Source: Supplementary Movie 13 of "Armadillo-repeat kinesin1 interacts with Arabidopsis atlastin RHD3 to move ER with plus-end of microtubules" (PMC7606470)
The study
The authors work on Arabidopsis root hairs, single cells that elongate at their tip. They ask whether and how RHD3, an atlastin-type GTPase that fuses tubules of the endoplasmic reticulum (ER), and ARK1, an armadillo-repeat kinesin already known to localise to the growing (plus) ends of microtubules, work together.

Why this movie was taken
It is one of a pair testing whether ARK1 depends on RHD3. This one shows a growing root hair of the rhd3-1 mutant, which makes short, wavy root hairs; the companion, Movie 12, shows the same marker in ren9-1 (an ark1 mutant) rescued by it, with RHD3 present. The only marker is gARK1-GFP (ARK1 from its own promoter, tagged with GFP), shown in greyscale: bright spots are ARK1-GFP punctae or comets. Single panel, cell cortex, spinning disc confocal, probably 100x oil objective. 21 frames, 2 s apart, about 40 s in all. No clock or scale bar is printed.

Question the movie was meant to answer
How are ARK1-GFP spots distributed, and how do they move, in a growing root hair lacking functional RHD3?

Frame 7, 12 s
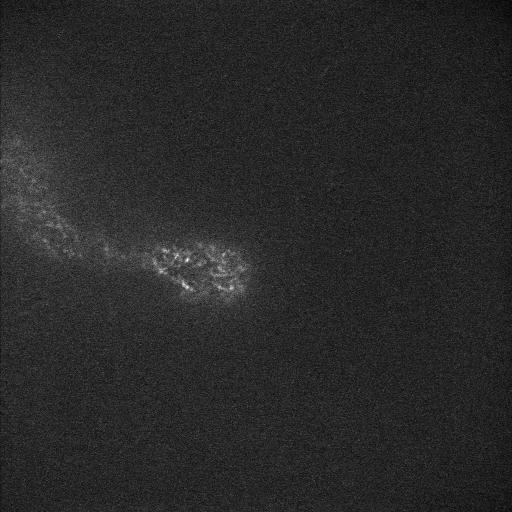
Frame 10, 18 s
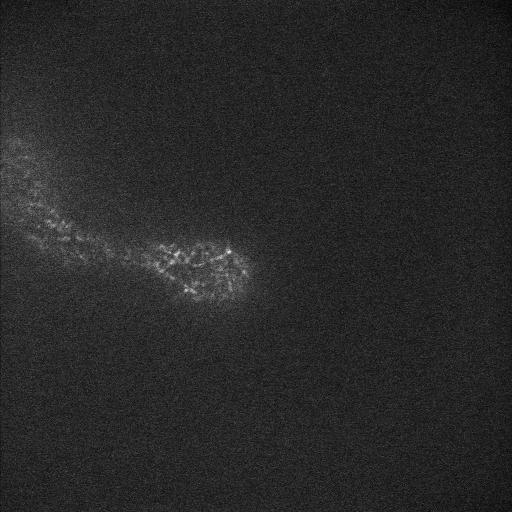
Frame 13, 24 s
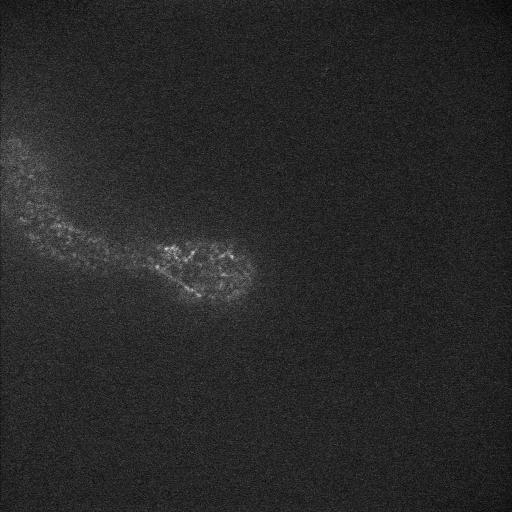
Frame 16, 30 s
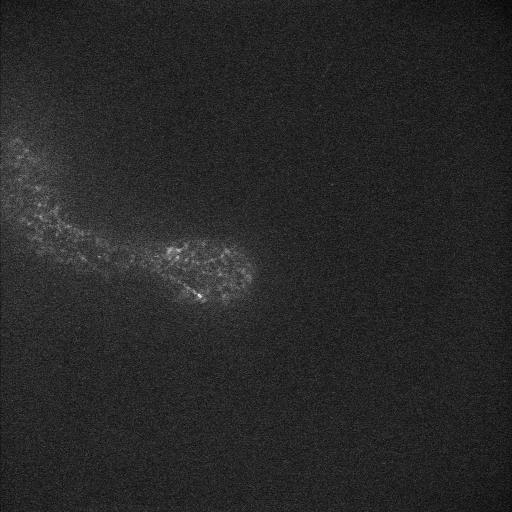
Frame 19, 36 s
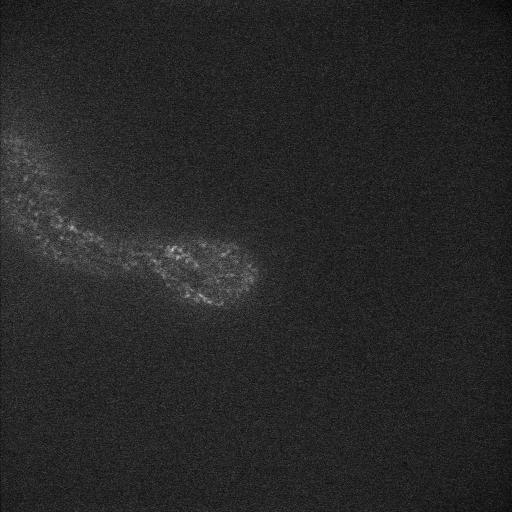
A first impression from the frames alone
ARK1 decorates a persistent track along its length, with one advancing front, without RHD3. The frames show separate flank spots becoming a nearly straight line by 20-24 s. Its tipward end advances in steps, and the line thins at 30 s and refills at 38-40 s in much the same place. The background describes ARK1 as a plus-end protein seen as comets, so signal along a long strand is unexpected. Possible readings are lattice binding, several plus ends in a bundle, ARK1 on an ER strand beside a microtubule, or ARK1 failing to stay confined to the end without RHD3. A caution is that the line runs close to the flaring lateral margin of the swelling, so part of it could be cortex seen edge-on as focus changes.

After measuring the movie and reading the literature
Kinesin marks a growing microtubule and its trail
In one root hair lacking the ER-fusion protein RHD3, the kinesin ARK1 shows a bright spot advancing at the usual microtubule-growth speed ahead of a fainter speckled line; the paper already plots this track, and hairs containing RHD3 show similar lines.

Two tests that would settle this cannot be run: the hair carries no microtubule or ER marker, and there is only one rhd3-1 movie. What follows is one line in one hair.

ARK1 is a kinesin that rides the growing ends of microtubules. The first reader saw a long ARK1-GFP line on one flank of a swollen rhd3-1 hair and asked whether ARK1 spreads along its track without RHD3.

The line is real. It is a narrow ridge holding one position from frame 3 to frame 21 and the strongest straight feature in the swelling against parallel and random controls. A bright front runs along it at 1.0 px/s, about 0.10 um/s by the Fig. 7g bar, near the mean the authors plot for both genotypes. Behind it the line is weaker: 21-29 grey levels over its surroundings until 28 s, 8 at 36 s, about 15 at 38-40 s. It is not the cell edge, since cell signal and a separate row of spots lie outside it.

The plainest account is a cortical microtubule or bundle growing towards the tip, with ARK1 mostly at the end and some along its length. The filament is inferred. The paper shows cortical microtubule bundles on one flank of other rhd3-1 hairs (Fig. 4p,q), which favours a bundle. Body speckles share no common speed, although the test recovers the front and simulated trains; irregular extra ends remain possible.

The link to RHD3 is not supported. Linear ARK1-GFP appears in 3 of 3 movies opened with RHD3. In Movie 12, 4 of 5 chosen trail segments have contrasts of 0.4-1.6, overlapping 0.5-1.8 here; the fifth shows none. In Movie 1 ARK1 texture follows the microtubule marker (0.52-0.55; bleed-through not excluded). Against this reading, body-to-front ratio is higher here (0.25 against 0.16 and 0.01), and the three Movie 12 ends are slower (0.32-0.63 px/s). With one hair each and neighbouring tracks in the background, neither difference can be assigned to genotype.

The source paper already displays the track: Fig. 7g is a mirrored projection of this movie with this line prominent, and the text reports randomised direction at unchanged velocity. It also says ARK1-GFP labels microtubules besides plus ends when transiently expressed in leaves, and Supplementary Fig. 4c shows an ARK1 strand in an untreated hair. Only the single-frame trail is undescribed. I score it low.

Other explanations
1. Several plus ends in a bundle (as a contributor about 35%; as the whole cause of the body signal about 12%). For: secondary spots near the neck and mid-line; Movie 12 has two advancing ends on one axis; Fig. 4p,q arrows mark cortical microtubule bundles on one flank of rhd3-1 hairs. Against: body speckles share no speed (best shifts +4, -2, +2 px at 2, 4, 6 s), while the front gives +3, +4, +6 px and simulated trains are recovered in 37 of 40 runs, the other 3 within 1 px. This excludes a regular train at front speed, not slower or irregular ends.
2. ARK1 spreading down the lattice because RHD3 is missing (about 5%). For: body/front 0.25 here against 0.16 and 0.01 on two Movie 12 tracks. Against: one hair each; those backgrounds contain neighbouring tracks; with local-valley background the contrasts overlap.
3. Cell margin or focus change as the whole cause (about 3%). Against: cell signal and separate spots lie outside; the path stays put while the front moves.
4. ARK1 on an ER strand (about 3%). No ER marker here, so an ER tubule alongside is not excluded. ARK1-dependent ER extension in leaf cells has about the same speed (0.099 um/s), so speed does not separate this rival.

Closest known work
PMC7606470 (source; opened) is the nearest paper I opened. Same: this hair as a time-projection, comet velocity, and microtubule labelling besides plus ends stated for ARK1-GFP in leaf cells. Left as new: only the description that, in single frames of this one rhd3-1 hair, a speckled line persists behind the front.
PMC3871054 (2013, ARK1 and AGD1; opened, searched for localisation terms only): same kinesin and cell type; no ARK1-GFP passage found.
PMC6216294 (fission yeast kinesins at plus tips; abstract only): kinesin accumulating behind plus tips; other organism and kinesins.
Eng and Wasteneys 2014, Plant Cell 26:3372 (cited; not found in the open collection; not opened): ARK1 as a plus-end tracker; known here only through the source, and possibly closer.

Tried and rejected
Cell edge: rejected. Chance alignment: rejected. Regular train of comets at front speed: not supported. Outline tracking: too noisy to use. Body/front ratios in Movie 12: unreliable, one of three tracks unusable; replaced by local-valley contrast on hand-picked segments, which is itself not blind. Marker test of the line: cannot be run.

